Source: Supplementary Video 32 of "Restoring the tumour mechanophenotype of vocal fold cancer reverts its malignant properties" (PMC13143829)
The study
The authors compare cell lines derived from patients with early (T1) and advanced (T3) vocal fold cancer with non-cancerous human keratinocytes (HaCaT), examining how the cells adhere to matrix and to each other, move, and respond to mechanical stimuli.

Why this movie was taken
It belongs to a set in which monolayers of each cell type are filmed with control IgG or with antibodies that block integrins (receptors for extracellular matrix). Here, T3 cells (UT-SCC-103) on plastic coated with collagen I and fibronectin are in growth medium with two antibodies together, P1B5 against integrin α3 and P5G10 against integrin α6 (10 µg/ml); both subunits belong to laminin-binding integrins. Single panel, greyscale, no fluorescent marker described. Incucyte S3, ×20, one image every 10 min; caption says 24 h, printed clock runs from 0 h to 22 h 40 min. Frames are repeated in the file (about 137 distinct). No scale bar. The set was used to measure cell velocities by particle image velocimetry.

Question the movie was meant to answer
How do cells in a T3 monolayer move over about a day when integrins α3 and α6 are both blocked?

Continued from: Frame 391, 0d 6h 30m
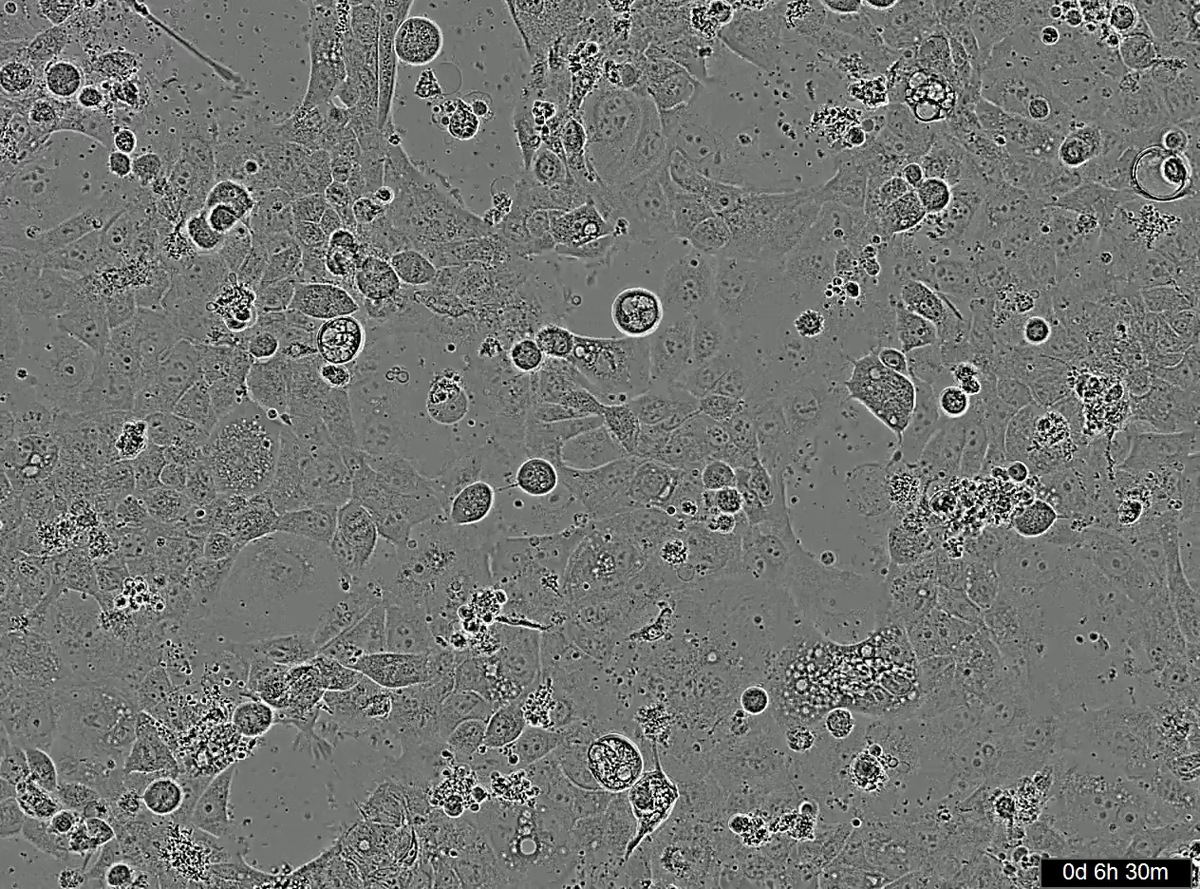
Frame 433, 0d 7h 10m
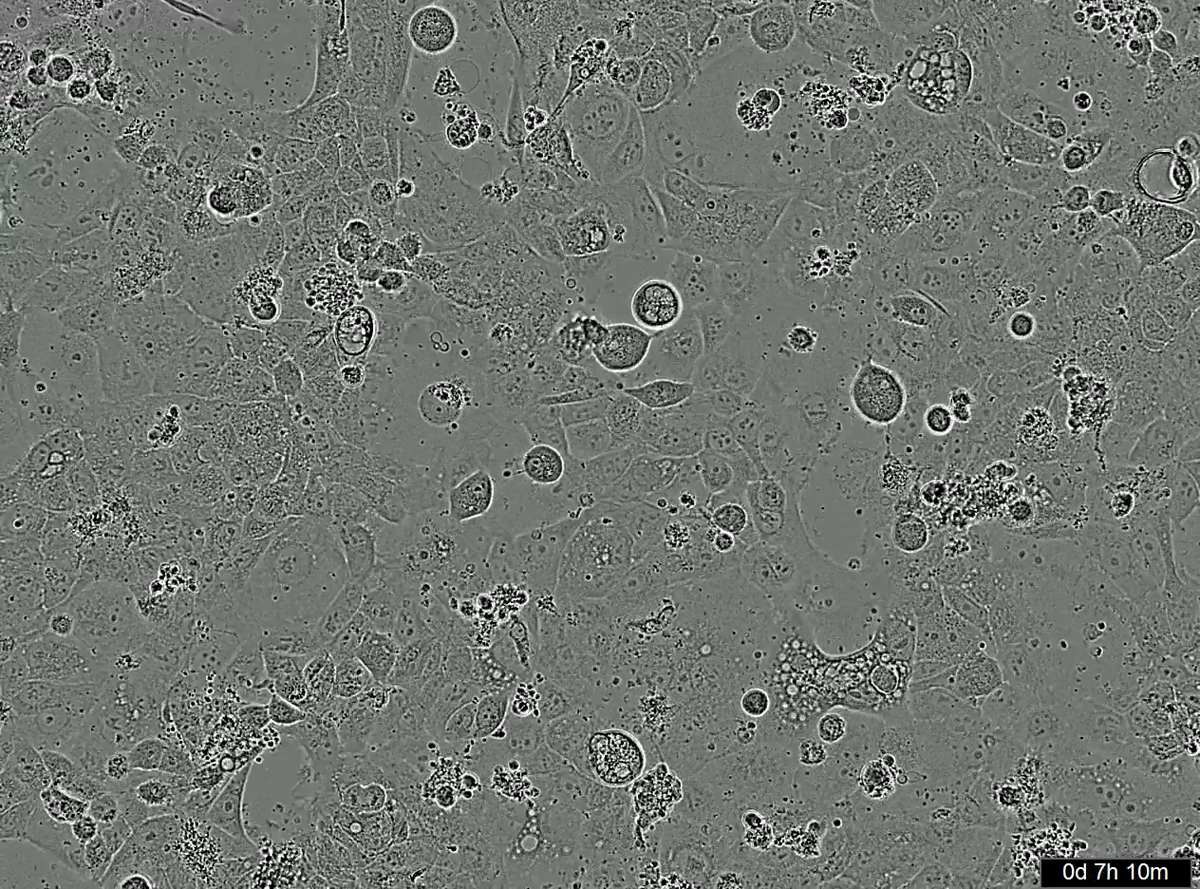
Long, abnormal mitoses now appear to end differently. The right-hand group of about four round cells flattens from 6h 40, leaving granular spread cytoplasm by 7h 10. This supports mitosis over apoptotic fragmentation, although separate daughters are hard to distinguish. The three upper-left cells instead become a lumpy, granular mass, so my multipolar-division reading is less secure there; failed cytokinesis or death could explain it.

Death and division remain closely mixed. Among three ovals left of centre, one breaks into vesicles by about 7h 10, while small round cells appear where its neighbours were.

Rounding continues below the upper-central opening, where a vesicle-filled cell draws in from flat to nearly round, mostly after 6h 50; failing grip or mitotic entry would both fit. The tailed polygon right of centre becomes an undivided oval. The large vacuolated cell's upper margin bows inward around a widening bare patch, suggesting tension between surviving anchor points. Inside it, a round body now lies in a clear crescent-edged space, as an engulfed neighbour or a cell pressed into it would. The lower-left tear and the upper gap both narrow, so closure still competes with retraction.

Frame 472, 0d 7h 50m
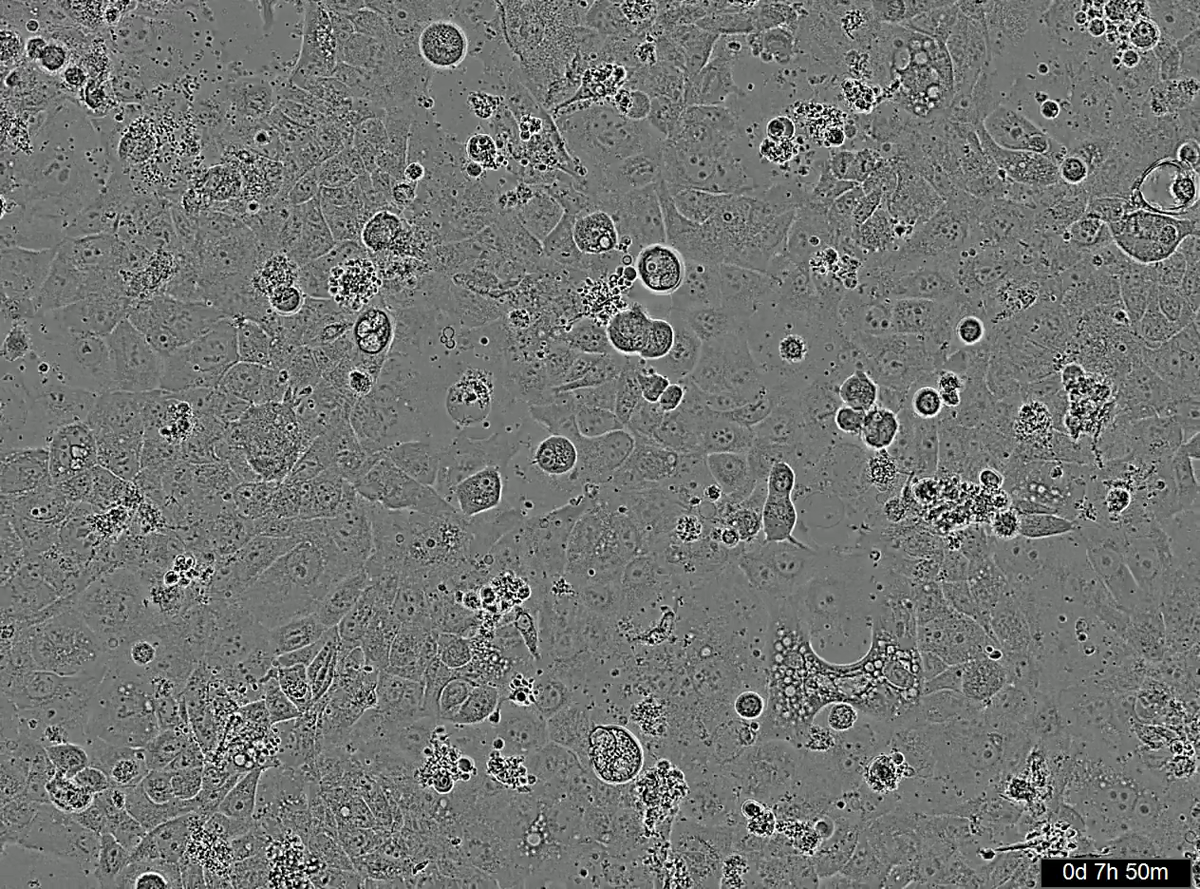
Another of the sheet's large, slow-rounding cells now appears to divide abnormally. The tailed oval right of centre becomes a sphere by 7h 30, breaks into two heavily blebbing lumps by 7h 40, and resolves into about three smoother round cells by 7h 50. Brief cortical blebbing followed by smoothing fits multipolar cytokinesis better than apoptosis, so its earlier contraction was probably prolonged mitotic rounding. The vesicle-filled cell below the upper-central opening splits by 7h 20, so its drawing-in was mitotic too, but its daughters stay round and pressed together; the clump beside it disperses into droplets, probably as a cell dies. Nearby, a spindle-shaped cell rounds up by 7h 30 and divides by 7h 50.

The upper-left lumpy mass flattens into granular, spread cytoplasm, making death less likely than I suggested, though separate daughters remain unclear.

Closure wins at the lower-left tear, which neighbours largely cover by 7h 50, and thin cells also advance across much of the upper gap, so sheet repair still proceeds with both antibodies present. Retraction continues elsewhere: the large vacuolated cell's upper margin bows deeper, and a cell above it narrows into a waisted column, perhaps dividing.

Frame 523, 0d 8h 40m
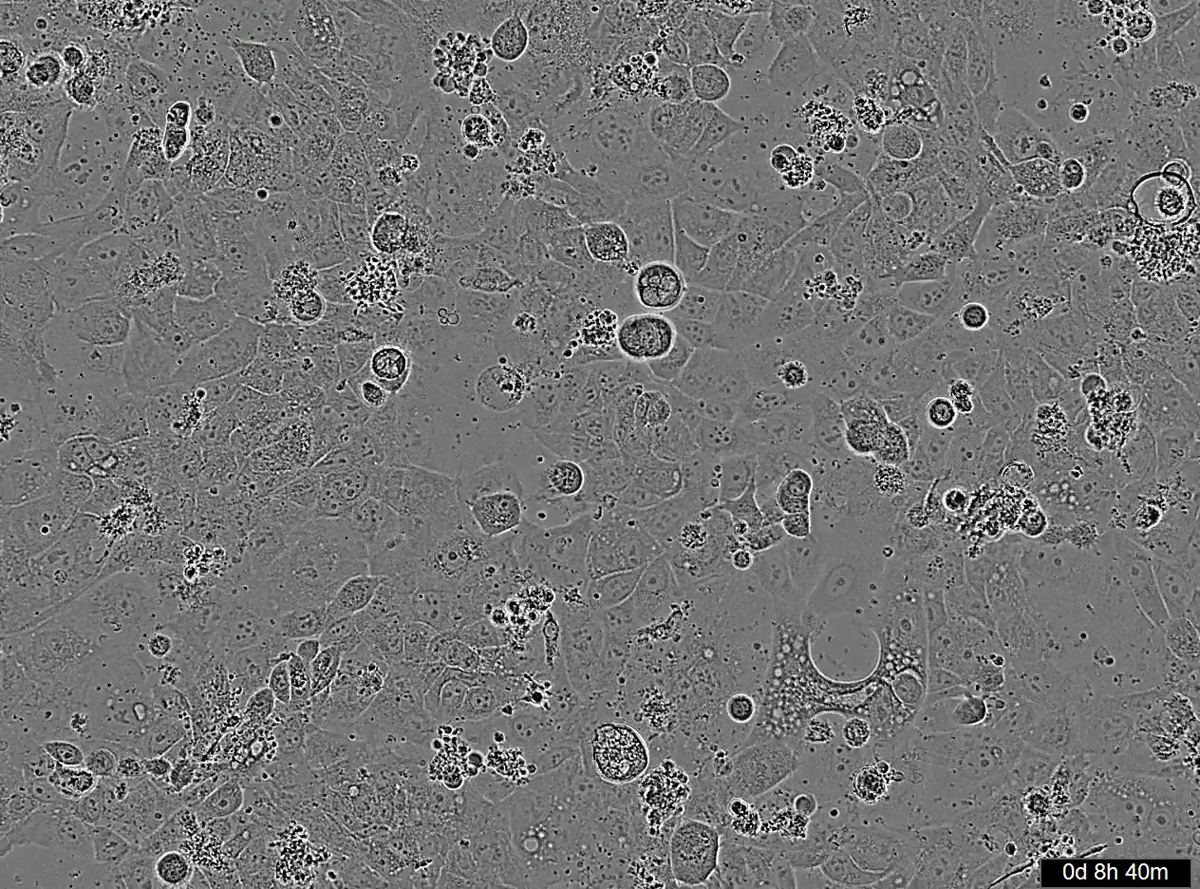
The sheet's abnormal mitoses are now giving mixed outcomes. Right of centre, the three cells from the blebbing sphere flatten together by 8h 40, strengthening the case for multipolar division. Near the upper centre, the pressed daughters of the vesicle-filled cell look like one oval by about 8h 10, but an internal boundary shows again by 8h 40, so two cells packed together is likelier than a regressing cleavage furrow. The waisted column's lower lobe carries a dark cross-bar at 8h 10, blebs at 8h 20 and is two cells by 8h 30, stacked under a third, so at least part of the column was dividing.

Ordinary division is faster: toward the upper right, a spindle-shaped cell contracts, appears to divide while held by retraction fibres at 8h 30, and respreads by 8h 40. Persistent fibres and quick respreading again show working matrix adhesion despite both antibodies.

The large sphere over the now mostly covered upper gap breaks into blebs between 8h 30 and 8h 40, from apoptosis or another multipolar division; whether the pieces smooth will help decide. At the right edge, a swollen granular cell disperses into droplets around 8h 40, probably by rupture. The large vacuolated cell stays anchored while its margin bows deeper, as expected under continuing tension.

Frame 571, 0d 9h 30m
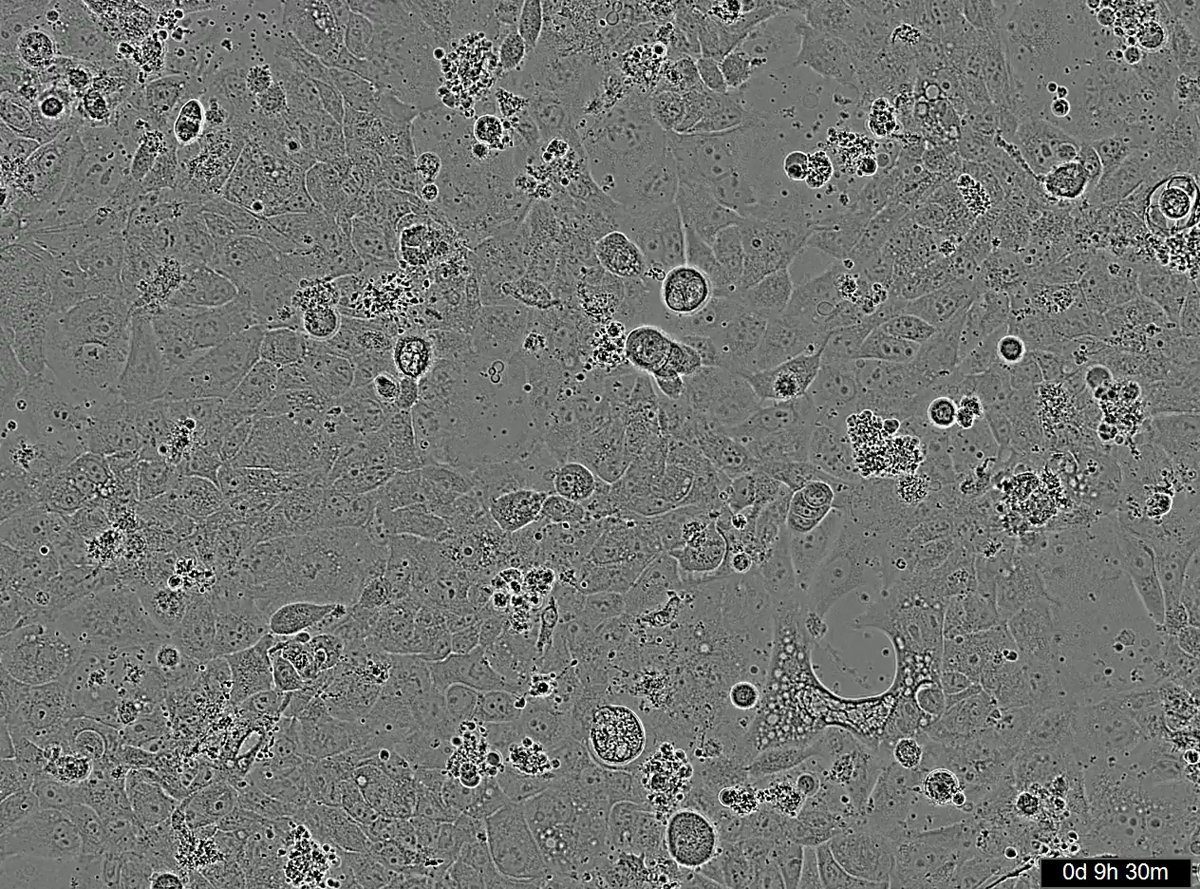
Death now accounts for more of the abnormal rounding. Right of centre, the granular, lobed group, apparently the cells I took as surviving products of a multipolar division, starts blebbing at its upper edge by 9h 0 and is a mass of droplets by 9h 10. Flattening therefore did not prove a viable outcome; in other cells, severe chromosome missegregation can kill the daughters. The sphere at the former upper gap also stays a cluster of fine droplets, favouring death over division there. A spiky cell left of the waisted column collapses into blebbing fragments within about 30 min.

The column's three stacked cells pull together into a smooth, banded oval by 9h 0, each band keeping its boundary, as tightly packed daughters would. The large oval near the upper centre is likewise partitioned; beside it a flat cell yields two small round cells by 9h 10 that begin spreading by 9h 30, so some probable daughters still attach.

Tension persists: a small triangular gap opens by 9h 20 among stretched cells in the upper right, while the large vacuolated cell remains anchored around its deep concave margin.

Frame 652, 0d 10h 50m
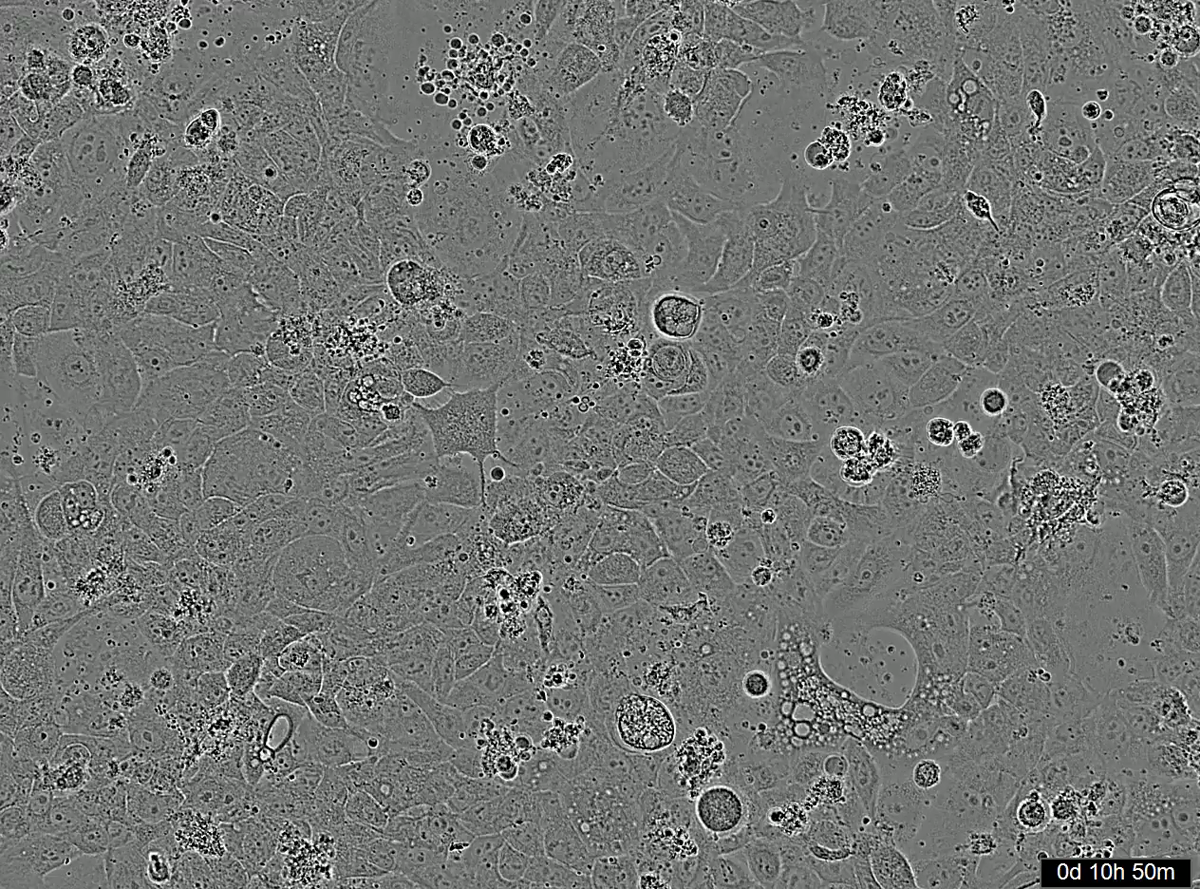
The sheet is still retracting in places, yet most of its probable division products respread. Left of centre, a star-shaped cell pulls out of a smooth area by 10h 50, leaving taut strands to anchors that held. That area was therefore probably, at least in part, a very thin spread cell, not the bare matrix I assumed at 3h 40. Contraction or failing adhesion would fit, as would early mitotic rounding.

The waisted column's stacked cells flatten between 9h 50 and 10h 20 with boundaries still between them, favouring complete, tightly packed daughters over incomplete cytokinesis or death. The lemon-shaped cell's daughters, round since 5h 30, also flatten by 10h 20, so regrip can take hours. The pressed pair beneath the vacuole-bearing upper-central sphere flattens too, but a round body stays within concentric outlines by 10h 50, as if one cell were being enclosed by another; in other carcinoma cells, a daughter can enter its sister or a neighbour during or just after mitosis (PMC5505699). The sphere itself stays undivided. The triangular gap closes, so matrix grip still suffices for local repair.

The droplet mass right of centre condenses into about three balls by 10h 20, from retracting blebs in live cells or compacting apoptotic remains. The large vacuolated cell stays anchored as a few vacuoles enlarge, probably by fusion.

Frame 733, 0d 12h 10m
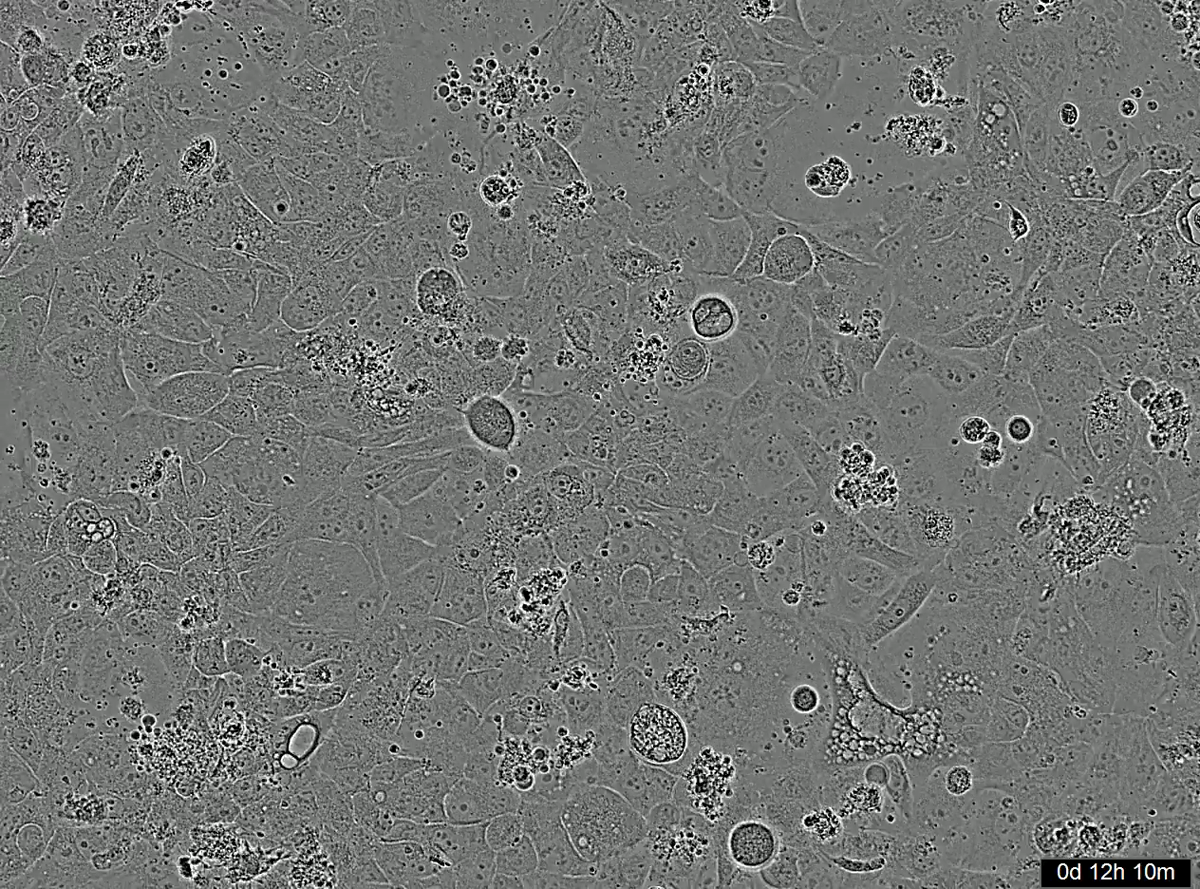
Several large cells are drawing in while still tied to the sheet, so contractile rounding is outpacing complete release. The star-shaped cell left of centre loses its long strands by 11h 30 and becomes a dense oval by 12h 10. Such gradual, smooth rounding fits early mitosis at least as well as failed adhesion, but it has not divided. A granular cell in the upper right rounds similarly, held by taut strands to its neighbours; a small gap opens beside it and largely closes by 12h 10. Near the right edge, another cell narrows into a spindle as bare slits open around it.

Ordinary division continues: a small oval above the star-shaped cell gives way to two round cells between 11h 50 and 12h 10.

Right of centre, the condensed balls remain lumpy and do not respread, shifting the balance back toward death. Two lower-left granular areas spread into droplets, probably from cells breaking up. The large vacuolated cell's vacuoles become fewer and larger, probably by fusion, while the clear area along its concave margin shrinks, perhaps covered by neighbours.

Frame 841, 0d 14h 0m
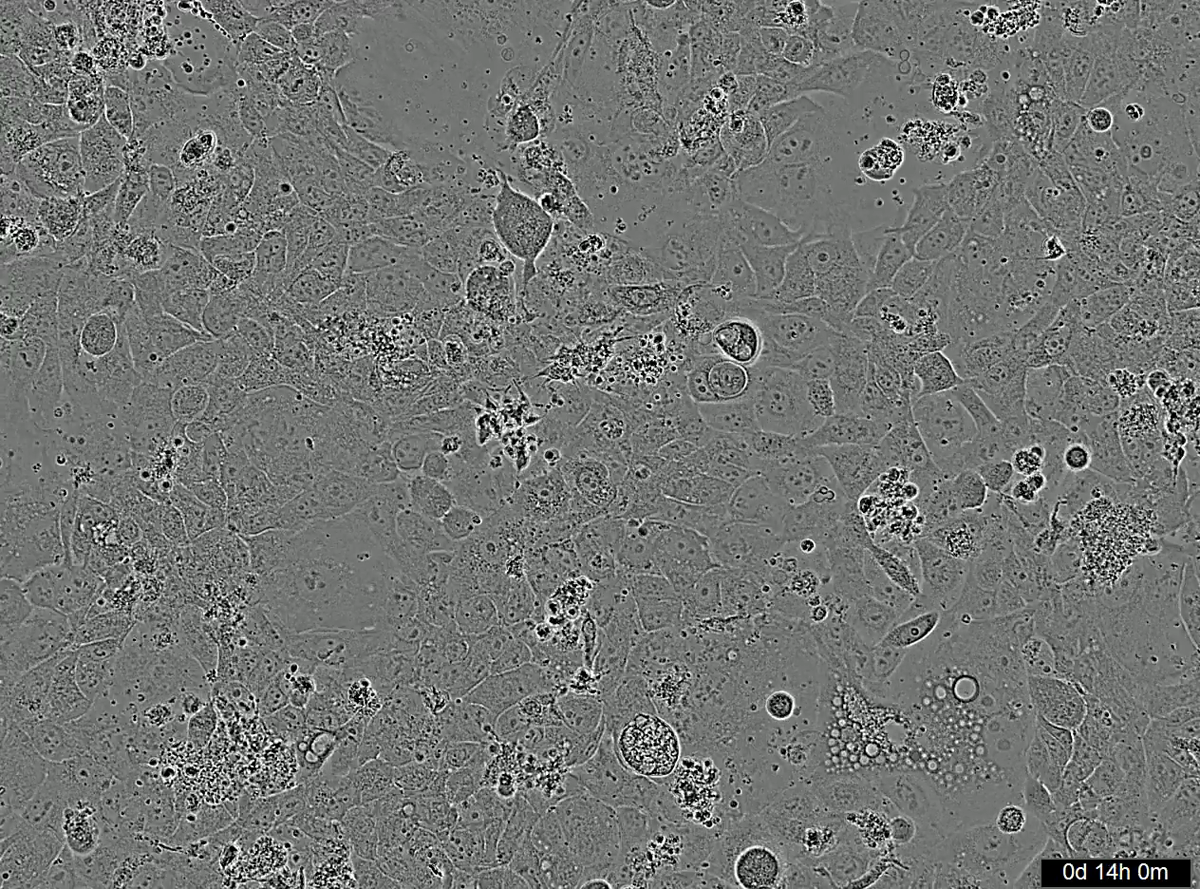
Prolonged rounding is ending differently in different cells. The former star-shaped cell, which I thought might be entering mitosis, breaks into droplets by 12h 30 and shrinks to a spiky clump by 14h 0, favouring death. A band of similar droplets forms beside it by 12h 40 and then compacts, probably from another dying cell. By contrast, the strand-anchored round cell above the centre abruptly flattens by 12h 40; it may have divided or left mitosis without dividing, but it did not detach.

Ordinary divisions remain quick. Right of centre, a spindle-shaped cell rounds up, splits by 13h 0, and its daughters largely respread by 13h 40. A neighbour and an upper-central spindle cell split by 13h 20, so grip still recovers under both antibodies.

Contractile pull continues as a broad upper-central cell draws into a tailed teardrop by 14h 0. The large vacuolated cell loses its concave margin after 13h 40, its vacuoles now scattered across a broader area; respreading or leakage could explain this.

